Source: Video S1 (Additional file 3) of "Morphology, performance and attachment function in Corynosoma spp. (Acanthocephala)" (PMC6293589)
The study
The authors compare body shape and muscle arrangement in 13 species of Corynosoma, spiny-headed worms parasitic in the gut of marine mammals, and film live larvae of two species to link muscles to movement and attachment.

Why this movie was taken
It records spontaneous movements of live, detached cystacanths (sexually immature larvae with adult morphology) of C. australe, taken from mesenteries of Argentine hake examined 3 to 4 days after capture and placed in a Petri dish with 0.9% saline. Transmitted light, stereomicroscope, 20-40×; no stain or fluorescent marker, so contrast comes from the body's own transparency. In this genus the wide, inflated part of the trunk is the foretrunk and the narrower part the hindtrunk; the hooked proboscis and neck can be inside or outside the trunk. Single view. Frame interval, playback speed, sex and number of worms are not stated; the file may join several clips. No scale bar or clock in the frames shown; the related figures have 1 mm bars.

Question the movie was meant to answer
How do the proboscis, foretrunk and hindtrunk move and change shape in a live, unattached worm, and how are these movements related in time?

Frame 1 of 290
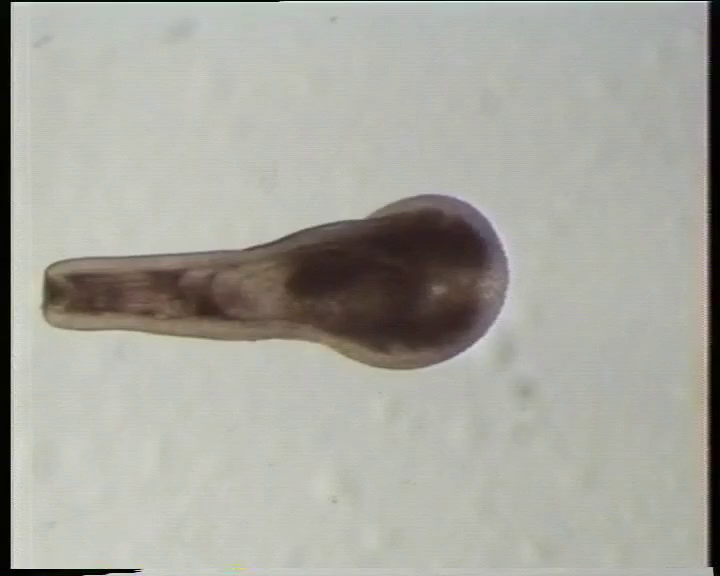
This Corynosoma australe cystacanth is a hydrostatic animal. A syncytial tegument and circular and longitudinal muscle enclose a fluid-filled body cavity, with no gut and no rigid skeleton, so contraction in one region must displace fluid and tissue elsewhere. In acanthocephalans generally, contraction of the muscular proboscis receptacle drives fluid forward and everts the hooked proboscis. An inverter muscle turns it back in, and the receptacle and neck retractors pull the apparatus into the trunk. In Corynosoma the spiny foretrunk is a second holdfast, which in a seal's gut is pressed against the wall. With no host tissue to grip here, the movie can show how proboscis, foretrunk and hindtrunk movements are timed relative to one another.

At the start the worm has its attachment apparatus stowed: no proboscis or neck projects from the rounded, inflated foretrunk, whose finely serrated edge probably marks the trunk spines. The dense mass filling the foretrunk probably includes the withdrawn proboscis, receptacle and neck, perhaps with the lemnisci, but they cannot be separated in transmitted light. The hindtrunk is extended as a slender cylinder, its paler wall surrounding darker internal organs, and it ends bluntly. One frame cannot tell whether this is rest or a moment within a movement cycle.

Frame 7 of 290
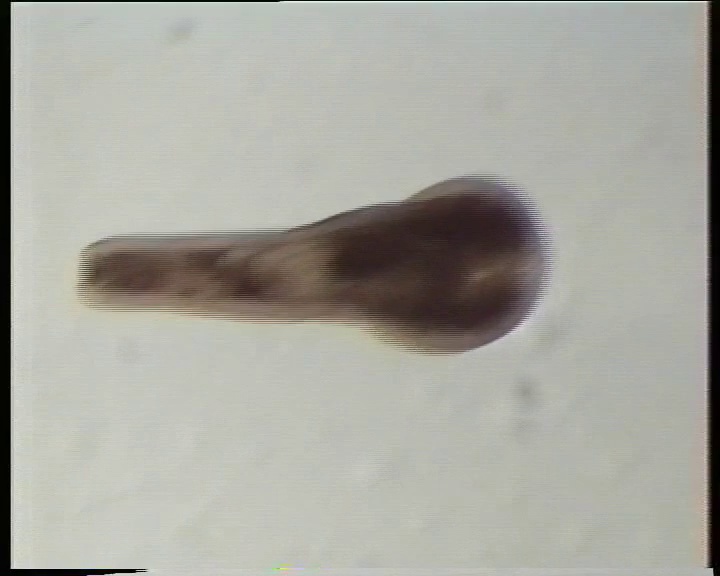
The worm keeps its attachment apparatus stowed, and its muscles produce no clear change in body shape over this short interval. The foretrunk stays broadly inflated with no proboscis or neck emerging, and the hindtrunk stays extended. Neither region shortens or swells beyond the motion blur, so there is no sign of fluid being driven from one to the other.

The body does shift forward and sideways, slowly at first and faster toward the end, but this is probably not locomotion. Foretrunk, hindtrunk and internal organs travel together, and small specks and pale patches around the worm move with it, as expected if the dish or saline is being shifted. The streaked pale spot in the foretrunk is blurred by that motion and cannot be read as an internal contraction. The worm may be between contractions or holding steady tone. The stowed posture now lasts several frames, but their real duration is unknown.

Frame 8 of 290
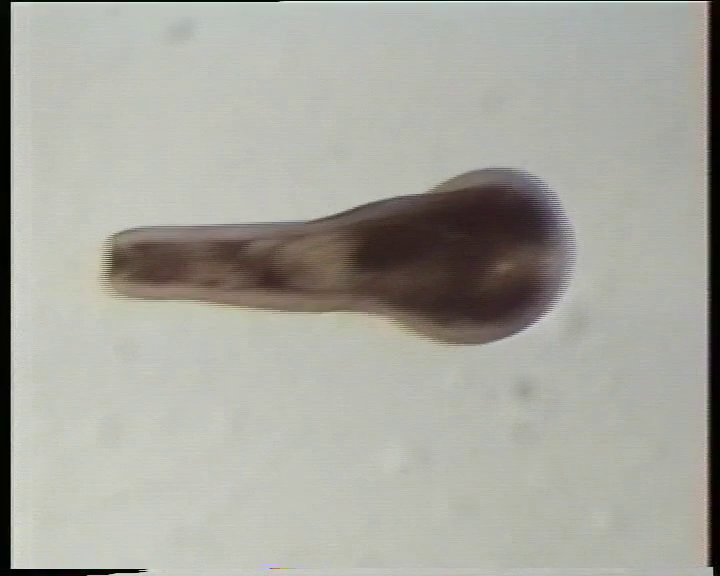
The worm keeps its proboscis and neck withdrawn and holds the same muscular posture. Its body again shifts forward and slightly sideways, but as a unit. The blunt hind end, the border between the dense foretrunk contents and the paler hindtrunk, and the rounded front all move by about the same amount. Body length and foretrunk width stay the same within the blur, so there is no sign of longitudinal muscle shortening the trunk or of fluid being squeezed between regions. The pale spot in the foretrunk also travels with the body, which argues against the receptacle moving inside it.

Faint patches in the surrounding field shift with the worm, so the dish or saline probably still carries it. To refine the earlier note, the darker specks stay fixed and are probably dirt in the optics, so they do not show that the worm is crawling. Whether the muscles are relaxed or holding steady tension cannot be told from this interval.

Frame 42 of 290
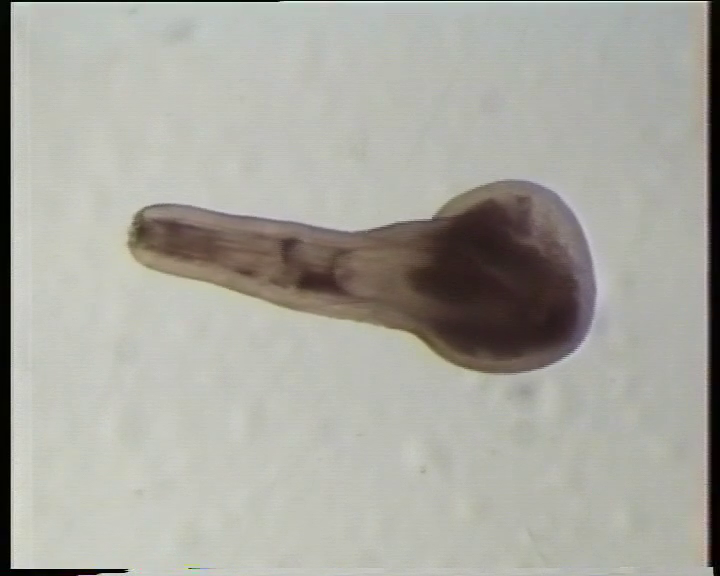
The worm now changes shape by its own muscles and draws dark contents out of its hindtrunk. Pale patches in the field settle early, yet the trunk keeps deforming, so drifting saline no longer explains the motion.

The foretrunk widens by about a tenth as its rounded front flattens obliquely, while total length hardly changes. Contraction there is probably uneven, redistributing fluid and tissue sideways. A clear space opens on one side between the front wall and the dense contents.

The hindtrunk pales steadily over the same period: its dark area falls from almost nine-tenths to about half, and it absorbs nearly a fifth less light in all. Axial rolling would rearrange dark organs but should not lower total absorption this much, so loose tissue or fluid is probably moving forward. The rear edge of the foretrunk contents also draws forward, leaving a longer pale stretch at the junction.

The hindtrunk meanwhile swings to one side and bends at the junction, as expected if its longitudinal muscle shortens more on one side. No proboscis emerges, so the foretrunk can reshape and fill while the hooks stay stowed.

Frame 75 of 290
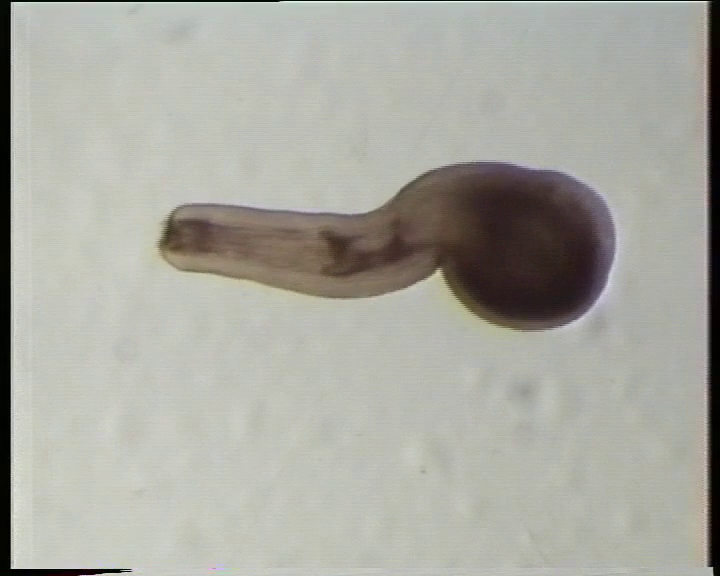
The worm now folds at the trunk junction and gathers its flattened foretrunk into a ball. The broad front narrows and rounds first, and its clear margin shrinks as the dense contents spread toward the wall. A notch then deepens on one side of the junction while the opposite wall arches into a smooth hump, fastest at the end. Longitudinal muscle has probably shortened along the notched side, perhaps with circular muscle helping to round the foretrunk. The notched side could be ventral, but this view cannot confirm it.

The hindtrunk stays long but curves, and it keeps paling until only about a third of its area is dark, most of the loss coming before the sharp fold. Its remaining dark organs shift forward toward the junction. Loose contents have therefore probably gathered in the foretrunk ahead of the strongest bending. The foretrunk's darker, ring-like interior fits that filling, though tilting would also lengthen the light path, so not all of its narrowing need be contraction. No hooks emerge: foretrunk and junction muscles can act while the proboscis stays withdrawn.

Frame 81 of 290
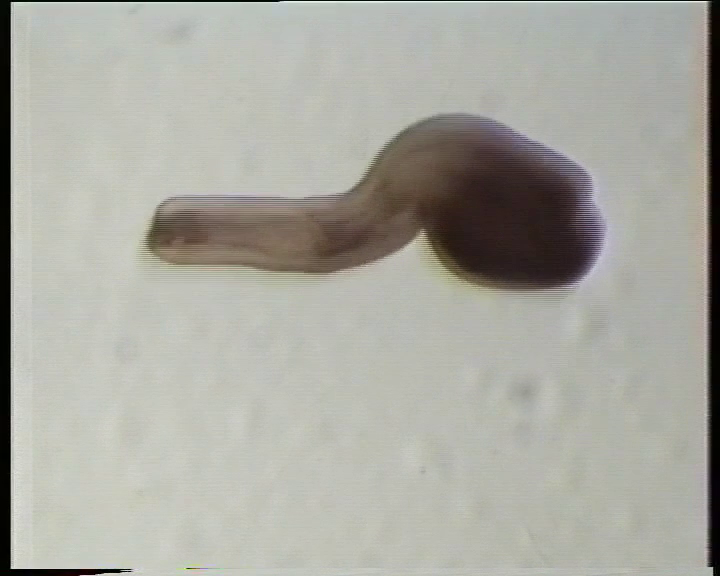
The worm deepens its fold, and the front of its foretrunk begins to divide into two parts. The foretrunk and junction lift toward the humped side much more than the hind tip, while patches in the field stay put, so the worm is bending itself. The hump rises and stays pale as the trunk steepens toward it, with overall length nearly unchanged. This fits longitudinal muscle shortening on the notched side while the opposite wall stretches over displaced fluid.

The rounded front then flattens obliquely, and a small dent appears in its margin, clearest at the end as movement quickens. Relative to the hind tip, the wall on the notched side of the dent does not draw back, so there is no measurable pull of the whole front into the trunk. The dent may be a crease between the hump-side shoulder and a part of the front that is starting to be pushed out, or local contraction of the wall; rotation bringing an existing rim into profile could look similar. No hooks emerge, so foretrunk shaping and bending still run together with the proboscis inside.

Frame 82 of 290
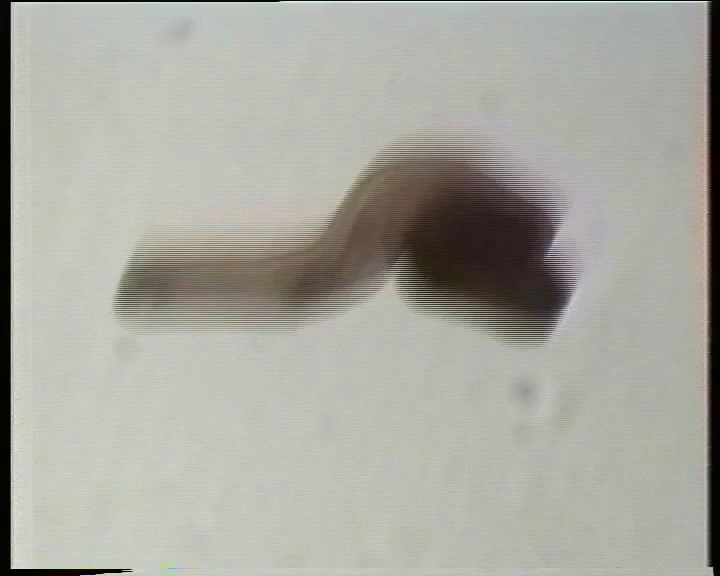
The worm holds its folded posture while its whole body shifts abruptly backward and toward the notched side. Hind tip, junction notch, hump and foretrunk all move by about the same amount within the blur, and overall length stays the same, so longitudinal muscle is probably keeping the junction flexed. Such an even jump, with nothing to grip, most likely comes from the dish or saline being moved; a sudden push by the worm is less likely, because it should change the angle between trunk regions.

The dent at the front of the foretrunk persists and now looks like a sharp cleft between the hump-side shoulder and a lobe on the notched side. Its straight edges follow the direction of travel, as does the slanted hind end, so motion smear exaggerates its depth. The lobe may be starting to push out, or the wall between may be creased by local contraction; this interval cannot separate them. No proboscis emerges.

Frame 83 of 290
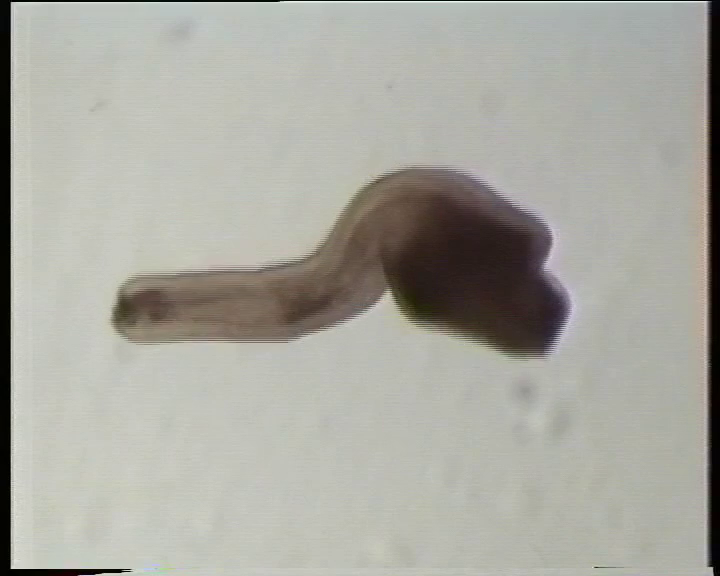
The worm keeps its fold, perhaps deepening it slightly, as the shift of its whole body slows. The junction and hump are carried a little less than the two ends, by about two percent of body length, which smear could partly explain. Longitudinal muscle along the notched side is therefore probably keeping up or adding to its tension. The opposite wall stays smoothly arched and the hindtrunk long, with no sign of a new squeeze of fluid between regions.

With less motion smear, the cleft proves to be a real crease between a rounded shoulder on the hump side and a lobe on the notched side. The lobe's formerly round margin is now straighter and its end blunt, as if this part of the foretrunk were narrowing and pressing outward, perhaps by circular muscle contraction and internal pressure. An oblique view of the rim could contribute. The dense contents press close to the notched side and leave a paler margin under the hump, as expected if bending crowds them to the inner side. No hooks emerge. Dark structures in the hind tip, now resolved against the paler hindtrunk, are probably terminal genital organs.

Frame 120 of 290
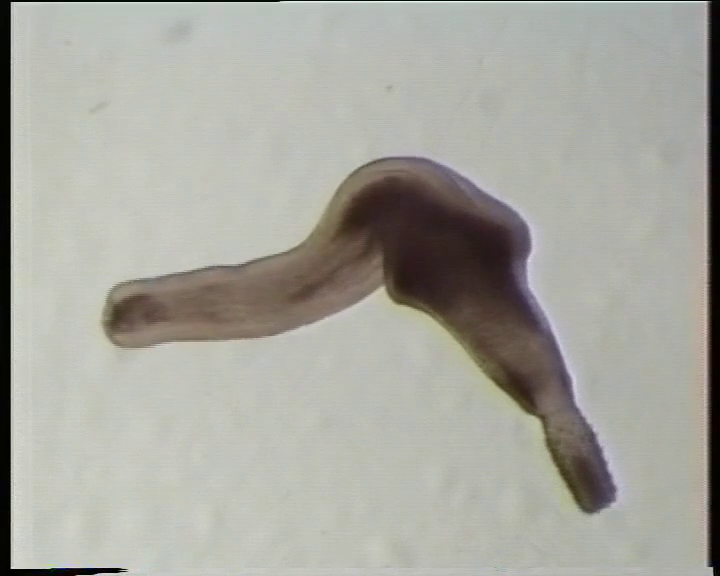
The worm now everts its hooked proboscis while keeping the junction folded. The notched-side lobe of the foretrunk front pushes out first, lengthening into a tapering cone while the crease beside it opens into the cone's shoulder. Only then does the proboscis emerge from the cone's tip. It appears abruptly, then lengthens more slowly as its hook-roughened margin unrolls. Receptacle contraction is probably driving fluid into it.

The cone probably combines spiny anterior foretrunk and neck, unrolled or stretched by internal pressure and narrowed by circular muscle. It pales as it lengthens, as expected if the receptacle and proboscis leave and the wall thins. Late on, dense tissue also extends back beneath the hump, perhaps displaced by pressure or by forebody contraction. The hindtrunk stays pale and barely changes length, so its strong shortening was not needed.

The exposed proboscis ends only about twice as long as wide, with a dark core in its distal half. Fully everted proboscides of male C. australe are about three times as long as wide (PMC5628790), and in another film of these larvae the everted proboscis is longer still and pale to its tip. The core is therefore probably still-inverted proboscis, and eversion is incomplete.

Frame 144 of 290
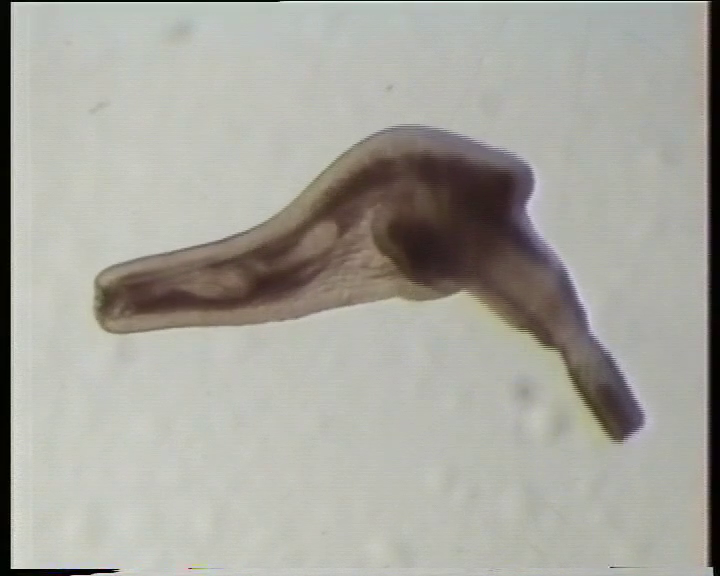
The worm keeps its proboscis everted while dark internal material runs back from the foretrunk through the junction and along the hindtrunk, reversing the forward gathering that came before eversion. It fills the junction first, reaches nearly to the hind end, then changes less. The hindtrunk absorbs about a third more light by the end and is about a tenth wider near its middle, so material has probably been added rather than merely turned into view. Foretrunk contraction probably squeezes body-cavity fluid and loose tissue backward, which fits the foretrunk centre growing paler. The dark strands outline pale oval bodies, perhaps gonads or glands, though the worm's sex cannot be read here. Some axial rotation may have helped reveal them.

Later and faster, the foretrunk and proboscis swing toward the humped side while the hind tip shifts little. The field stays still, so the worm moves itself. The notch fills with wrinkled, bulging wall, probably longitudinal muscle changing tension as the trunk rolls. The proboscis keeps its length, so the trunk can redistribute its contents without retracting the hooks.

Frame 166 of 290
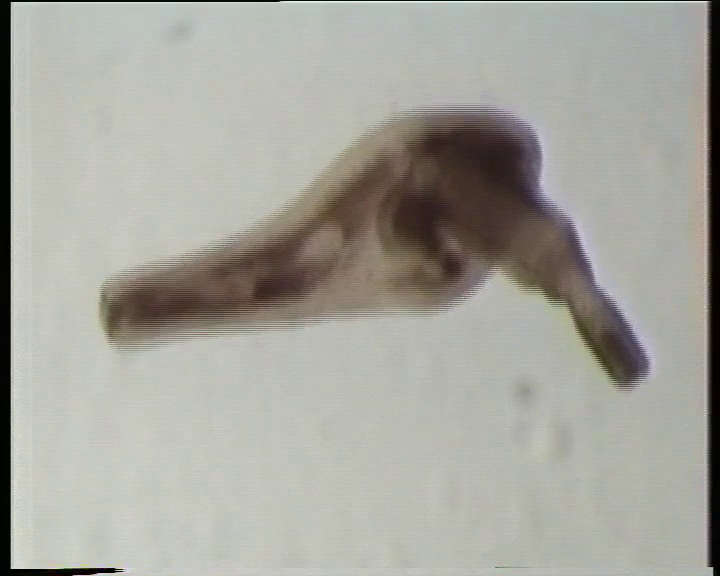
The worm draws the base of its cone back while the proboscis stays everted. The cone shortens and gathers transverse creases, quickly at first and then hardly at all, whereas the proboscis keeps its length beyond the constriction at its base. This fits neck or receptacle retractors, perhaps helped by longitudinal muscle of the anterior foretrunk, pulling back the support without engaging the inverter muscle that would turn the hooks in.

As the cone withdraws, the foretrunk rounds up on both sides of it: the hump's shoulder fills out, and a pale lobe bulges on the notched side. Returning tissue and fluid probably swell the wall there. A dark strand with a pale gap beside it appears near the notch, perhaps a retractor or lemniscus coming into view as the trunk rolls. The hindtrunk barely changes and keeps its dark contents.

The worm then holds this shape; the final blurred shift also carries patches in the field, so it is passive.

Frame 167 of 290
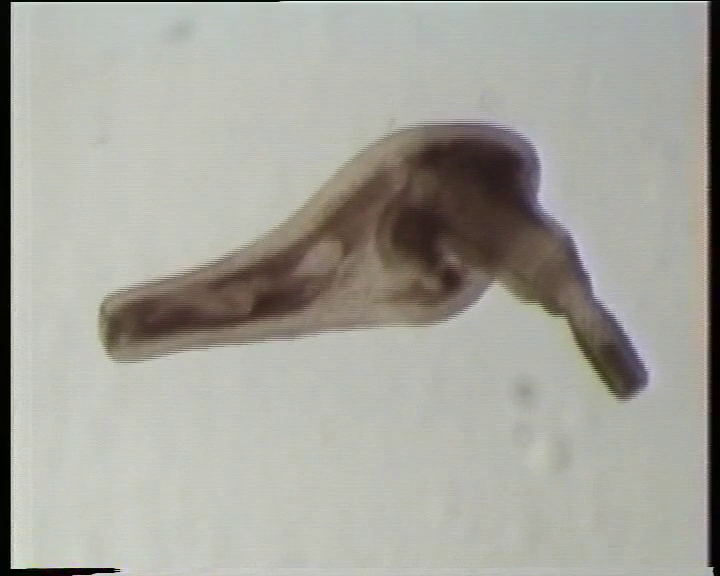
The worm holds its posture, with the proboscis everted, the cone base drawn back and the trunk folded, while its whole body is carried passively toward the notched side. Hind end, hump and cone travel together and a pale patch in the field moves with them, so the dish or saline is probably still moving. The proboscis tip seems to shift slightly less than the hump, but the difference is within the motion smear and is not evidence of retraction.

The cone keeps its creases and the proboscis its length, so the retractors probably maintain their pull while the inverter muscle stays unengaged; a relaxed, fluid-supported pause could look the same over so short an interval. Dark material still outlines the pale oval body in the hindtrunk, and the dark strand beside the notch keeps its place within the trunk, giving no sign of new fluid displacement or axial rolling.

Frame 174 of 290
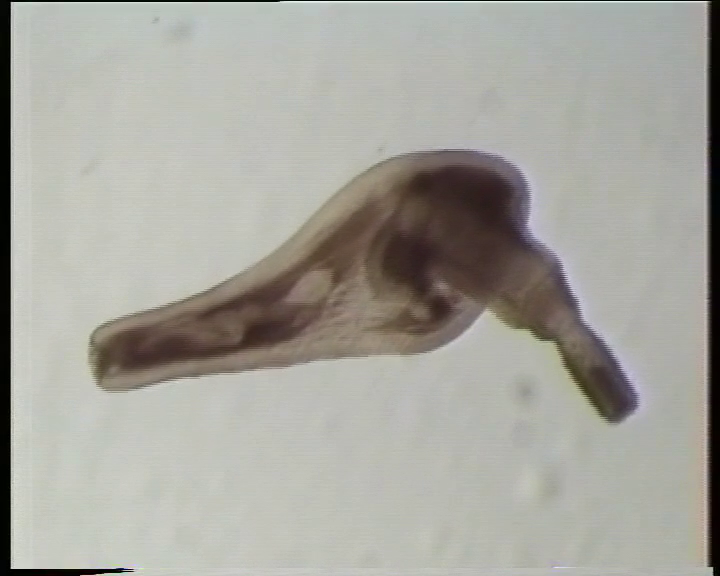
The worm holds a stable working posture, with the proboscis out, the cone base drawn back and the trunk folded, while its body is again carried passively backward and toward the notched side. Hump, hind end and a pale patch in the field drift together, a little faster midway and then slowing. The cone and proboscis lag very slightly behind the hump, but too little to separate a small swing or retraction from smear.

As the smear lessens, fine transverse wrinkles stand out in the notched-side wall and the cone keeps its creases. Both fit tegument gathered over shortened longitudinal muscle and a support held back by its retractors, though slack wall could also wrinkle. The proboscis keeps its length and its dark core stays in the distal part, so neither the inverter nor further eversion is visibly at work. If the core is still-inverted hooks, eversion is incomplete; densely packed hooks would look similar. The dark hindtrunk contents stay put, so no new fluid displacement accompanies the hold.

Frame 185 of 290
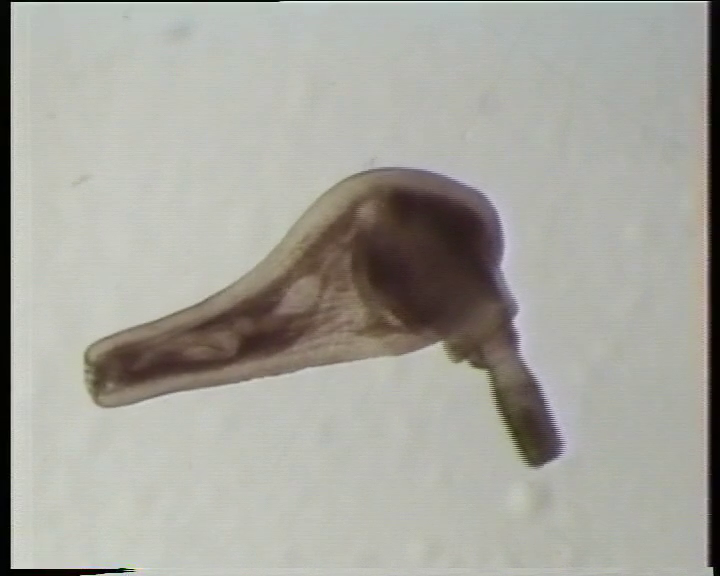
The worm resumes pulling in the cone after its pause, still without retracting the hooked proboscis. The cone shortens slowly at first, then faster toward the end, until its wall is heaped into a folded collar around the proboscis base. The proboscis keeps its length and distal dark core. Neck or receptacle retractors are probably drawing the support into the trunk while the inverter stays unengaged.

As the cone withdraws, the dense foretrunk contents gather into one dark ball that covers the pale gap on the notched side, as expected if the receptacle and neck tissue crowd back inside. Trunk rolling may contribute. The hump draws back toward the nearly stationary hind tip, and the proboscis swings toward the notched side. The field barely moves, so this is active flexion, probably longitudinal muscle shortening on that side. The hindtrunk keeps its contents.

In a host, with the hooks anchored, the same pull could bring the spiny foretrunk against the gut wall.

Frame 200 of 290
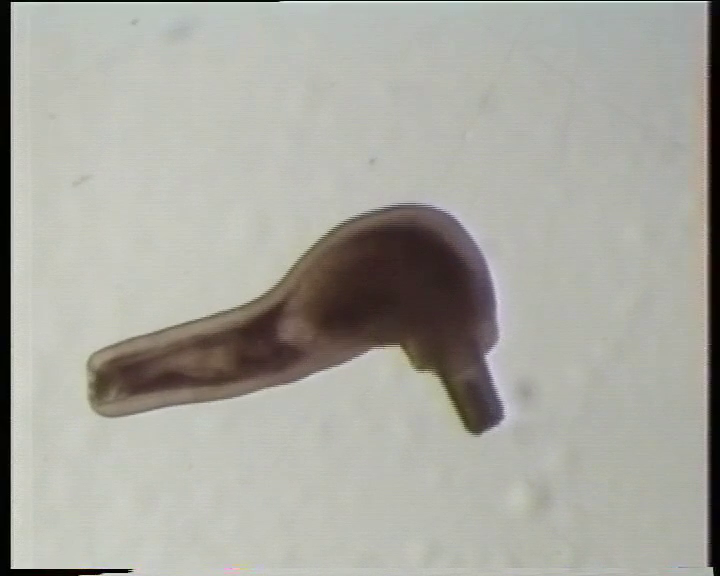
The worm now starts withdrawing the proboscis itself, after first gathering in its support. The proboscis swings toward the hindtrunk at nearly full length, then shortens and tilts partly back, losing over two-fifths of its exposed length by the end. Its blunt tip and dark core keep their form while the paler basal part disappears into the collar. If the inverter were rolling hooks inward from the tip, the core should lengthen as the proboscis shortens, and it does not do so clearly, so neck or receptacle retractors are probably pulling the organ in largely whole. A small tip inversion hidden in the core cannot be excluded.

As the proboscis shortens, the dense foretrunk contents spread back to the junction and the pale gap behind them closes. Returning receptacle and displaced tissue probably push them there, though trunk rolling may help. The hump lowers and lengthens, while the wrinkled notched wall draws into a smoother concavity. The hind tip and field stay still, and the hindtrunk keeps its girth and dark contents, so most of the displacement is taken up within the foretrunk.

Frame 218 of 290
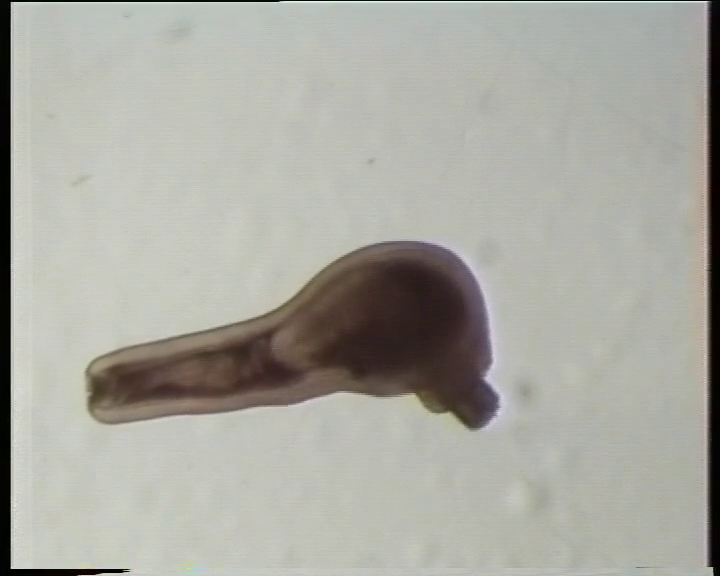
The worm continues to withdraw its proboscis while unfolding at the trunk junction. The foretrunk first settles quickly toward the notched side, carrying the proboscis with it, then moves more slowly as the exposed proboscis shortens to a stub. The tip stays blunt and dark while the collar closes over the base. This again fits neck or receptacle retractors pulling the proboscis in largely whole, although inversion from the tip could be hidden in the dark core.

The notched wall changes from concave to gently bulging, probably because its longitudinal muscle relaxes and returning tissue and fluid fill it out. The dense contents do not keep moving back: they become concentrated forward and toward the notched side, while a paler zone lengthens behind them. Forebody reshaping or slight rolling could explain this, so withdrawal need not simply push contents rearward. The hindtrunk keeps its length and girth, and the field is still, so the foretrunk and junction do most of this active movement.

